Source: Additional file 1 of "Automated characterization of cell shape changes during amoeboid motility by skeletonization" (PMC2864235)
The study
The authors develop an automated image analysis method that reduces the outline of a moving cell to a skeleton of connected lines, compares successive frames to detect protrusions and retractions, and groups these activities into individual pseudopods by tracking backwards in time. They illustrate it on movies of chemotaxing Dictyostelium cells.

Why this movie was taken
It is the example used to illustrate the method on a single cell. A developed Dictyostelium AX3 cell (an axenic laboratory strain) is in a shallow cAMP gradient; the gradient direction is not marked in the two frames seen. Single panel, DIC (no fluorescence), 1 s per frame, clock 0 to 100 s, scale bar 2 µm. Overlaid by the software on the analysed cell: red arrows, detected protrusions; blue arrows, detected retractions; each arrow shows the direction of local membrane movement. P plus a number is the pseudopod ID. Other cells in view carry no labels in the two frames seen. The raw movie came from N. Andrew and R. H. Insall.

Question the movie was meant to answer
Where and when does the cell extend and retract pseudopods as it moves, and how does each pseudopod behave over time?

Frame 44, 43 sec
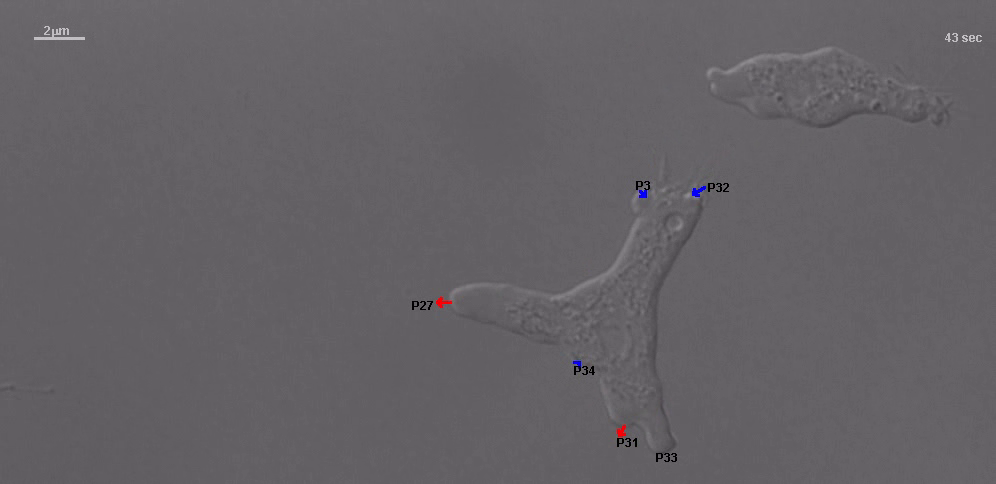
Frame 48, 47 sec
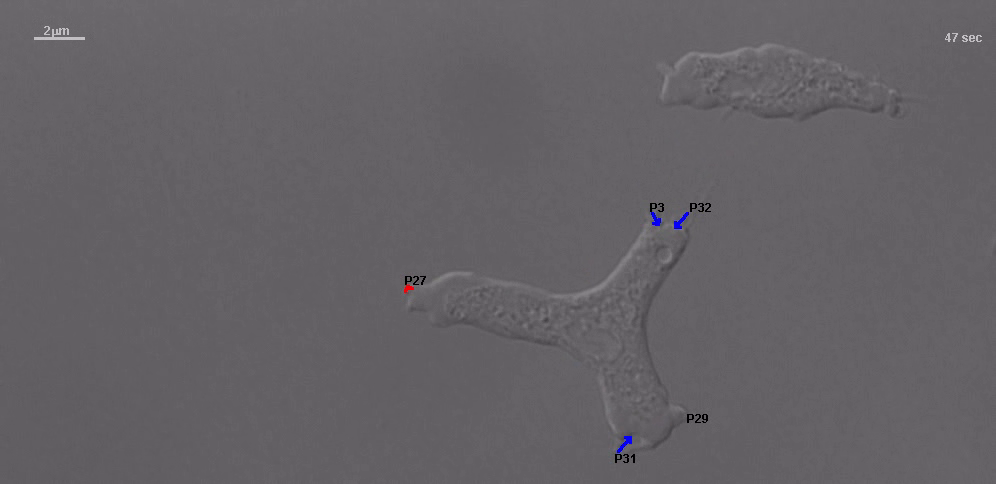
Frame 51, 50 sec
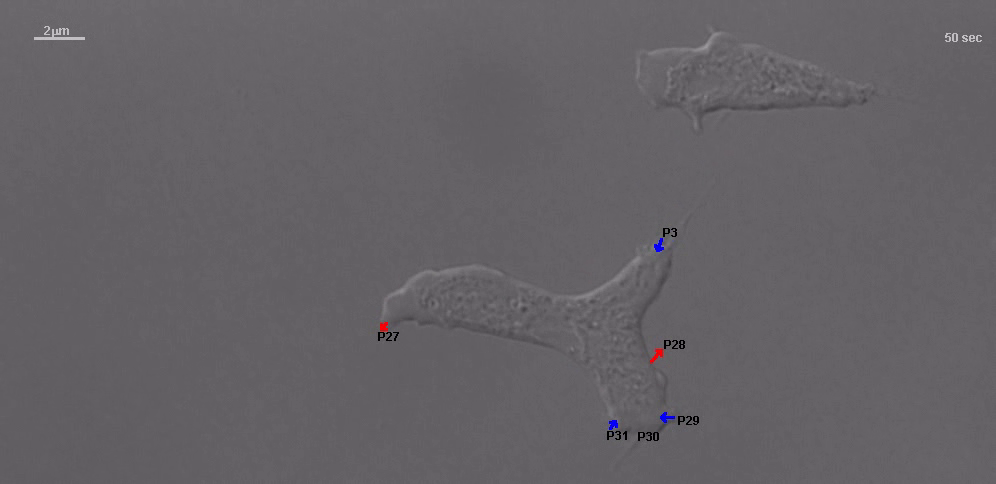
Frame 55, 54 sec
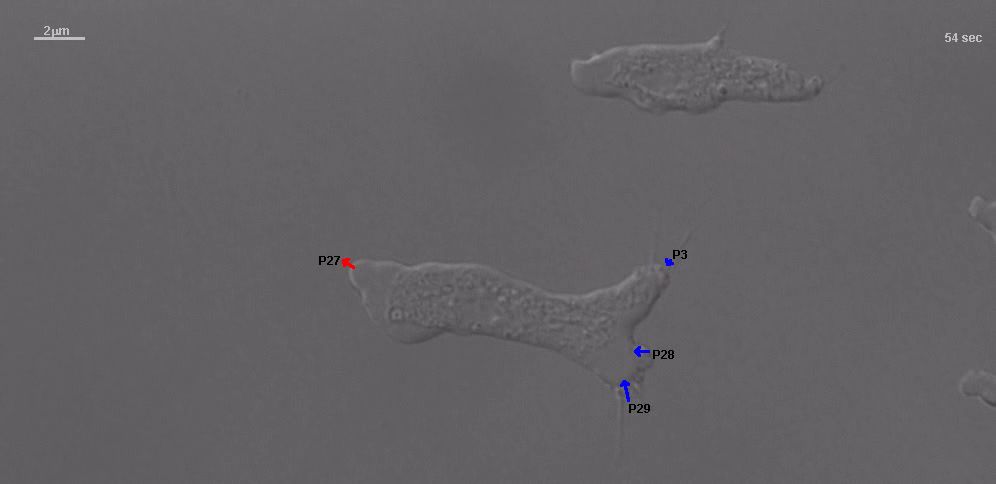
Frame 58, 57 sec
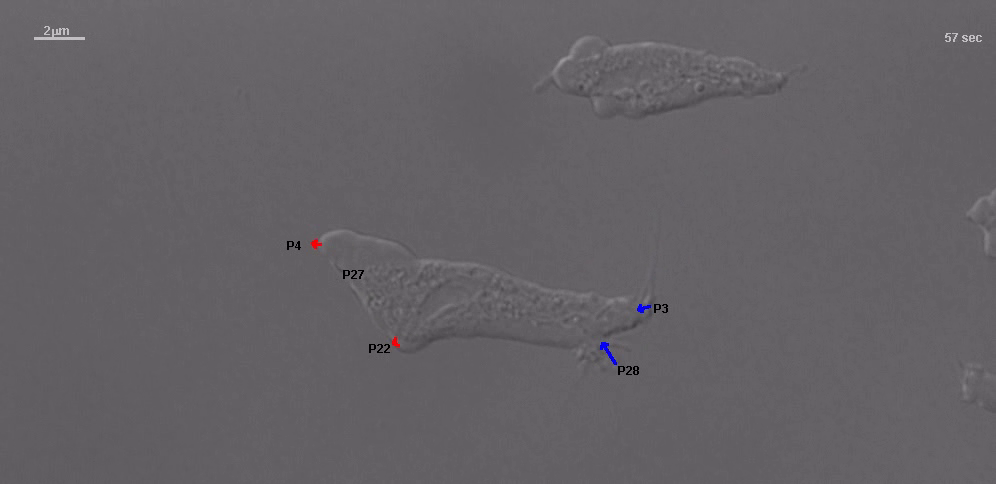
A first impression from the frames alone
Losing pseudopods stay parked on the substrate while the cell moves away from them. Seen: the end of the P17/P19 arm stays within about 1 µm of one place in the field from about 65 to 77 s, while P4 and P3 each travel several µm. The P31/P33 end is similarly parked from about 42 to 52 s while P27 runs ahead. The notes describe these arms as holding length or stalling. In the substrate frame they look anchored and are left behind. Inference: an arm may lose because it is stuck in place as actin growth stops, so adhesion release would time its collapse. Positions are rough readings from the sheets.

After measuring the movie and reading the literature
Some losing cell arms park before being withdrawn
When this crawling amoeba gives up a side arm, the arm's end can stay almost fixed for several seconds while the cell moves on and is then pulled in, clearly so in one of the two arms named and loosely in the other; such stationary 'feet' were already described in this organism.

A chemotaxing Dictyostelium cell often has several arms and leaves along one. The first reader saw the ends of two abandoned arms stay put while the cell moved away, and suggested that arms lose because they are stuck. Whether they are stuck, and whether letting go times the collapse, cannot be tested in DIC.

The parking is strict in 1 of 2 named arms. With the cell outlined in every frame, the later arm's outer edge stays within 0.40 µm at 67-77 s while the cell centre moves 2.8 µm. Its speed falls from 0.45 to 0.01 µm/s, then it is withdrawn at 0.60 µm/s. In 10 s windows from 67-69 s, 84-89% of that end moves under 0.4 µm, against 28% for the outline in general; neighbouring windows fall to 11-47%. The earlier arm is only loosely parked: it advances, creeps back at 0.14 µm/s, then collapses at 0.51 µm/s, and in the stated 42-52 s only 33% of its end moves under 0.4 µm. Fibres remain beyond both ends, though they also trail ordinary rears.

Parking is not a rule. Of four losing arms in this movie, 2 of 4 hold for at least 8 s and 2 of 4 for 3-4 s. In the only other movie, 1 of 2 arms is informative: held about 40 s along its axis, with 2 µm of sideways drift.

The causal idea has results against it. The parked end of the later arm widens from 1.1 to 3 µm, so growth has not simply stopped, and the earlier arm has no single release moment. In its favour, the collapses are 1.4-1.7 times faster than the net advance of the rear edge. Timing by position is at least as good: the paper reports a switch to retraction as pseudopods drift backward. Myosin rises during withdrawal in 2 of 2 arms of the other movie, but not clearly before, and the authors find no simple link.

The source paper plots superimposed outlines for 63-87 s (Fig 5C) and low net speeds for P17, P19 and P31, without discussing parking in the parts read. The nearest paper, opened, already shows AX3 pseudopod tips stopping as stationary feet later retracted at the rear, rarely so in a weakly adhesive mutant. The finding is ordinary. What remains is the widening before collapse, clear in one arm.

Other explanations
1. Withdrawal is set by the arm reaching the side or rear (contraction or loss of actin growth), adhesion merely resisting: about 55% as main timer. For: the paper finds retraction more probable as a pseudopod drifts backward; tabulated retraction speeds are alike for P17 (12.2 px/s), P29 (11.0) and the rear P3 (11.3); in the other movie myosin at the arm end relative to the whole cell rises during withdrawal in 2 of 2 arms (0.86 to 1.14; 0.71 to 1.12). Against: the net advance of the rear right edge at 60-90 s is 266 px in 30 s, 0.35 µm/s (positions), so the collapses are about 1.4-1.7 times faster; the frame-to-frame mean of 0.41 µm/s includes jitter. The myosin rise does not clearly precede withdrawal, and the tip box includes more cell body as the arm shortens. The authors find no simple link between myosin and retraction.
2. Release of adhesion as timer: about 20%.
3. Competition for actin with the winning pseudopod: about 15%; abstract only, not testable in DIC.
4. End lifted off the substrate and only apparently parked: about 7%. Against: fibres and a flared still end.
5. Drift or overlay artefact: below 3%.
Rivals 1-3 can act together.

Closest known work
Nearest, opened: PMC3212573 (Van Haastert 2011). Same: developed AX3 on glass at 1 frame/s; tip speed relative to the substrate drops abruptly to nearly zero when growth ends (20 pseudopods); stationary side bumps called feet are retracted at the rear; rare in the weakly adhesive gbpD-null mutant. It also proposes that adhesion can impair pseudopod growth and induce retraction. Differs: side bumps in general, lasting about 1 minute, not long arms that lose a contest and are held 8-12 s. Left as new: only the holding times of a few long losing arms and the widening of one before collapse.
PMC9197732 (opened in passages): ventral foci are stationary; actin dots anchor traction and last 15-20 s. No losing arms.
PMC7425996 (opened in passages): adhesion stimulates Scar/WAVE phosphorylation; without it pseudopods live longer. Does not follow arm ends.
PMC12088397 (not opened; abstract): pseudopods compete for actin.
PMC3916393 (not opened; abstract): anchoring and controlled de-adhesion in protrusion/retraction cycles.

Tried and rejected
First segmentation lost parts of the cell and was replaced. The mask at 41 s is too small (16842 px), so the 41 s outline values, including the 82% window, are weak. The right-edge track during arm 1 jumps between arms, so its values in a check were not used. The 10 s outline measure underestimates advance: at the front it gives only 0.7-1.3 µm where the tip moved about 3.6 µm, because it is capped by arm width; it is used only for the under-0.4 µm fraction. Over 4 s, 62% of the whole outline is within 0.4 µm, so short windows do not separate parking from ordinary stillness. The lower-left arm was first clipped at row 300, giving a false plateau; unclipped, it holds about 3 s. The P15/P1 arm read-out mixes arm and body edge and was not used. The first script on the second movie failed and was redone.

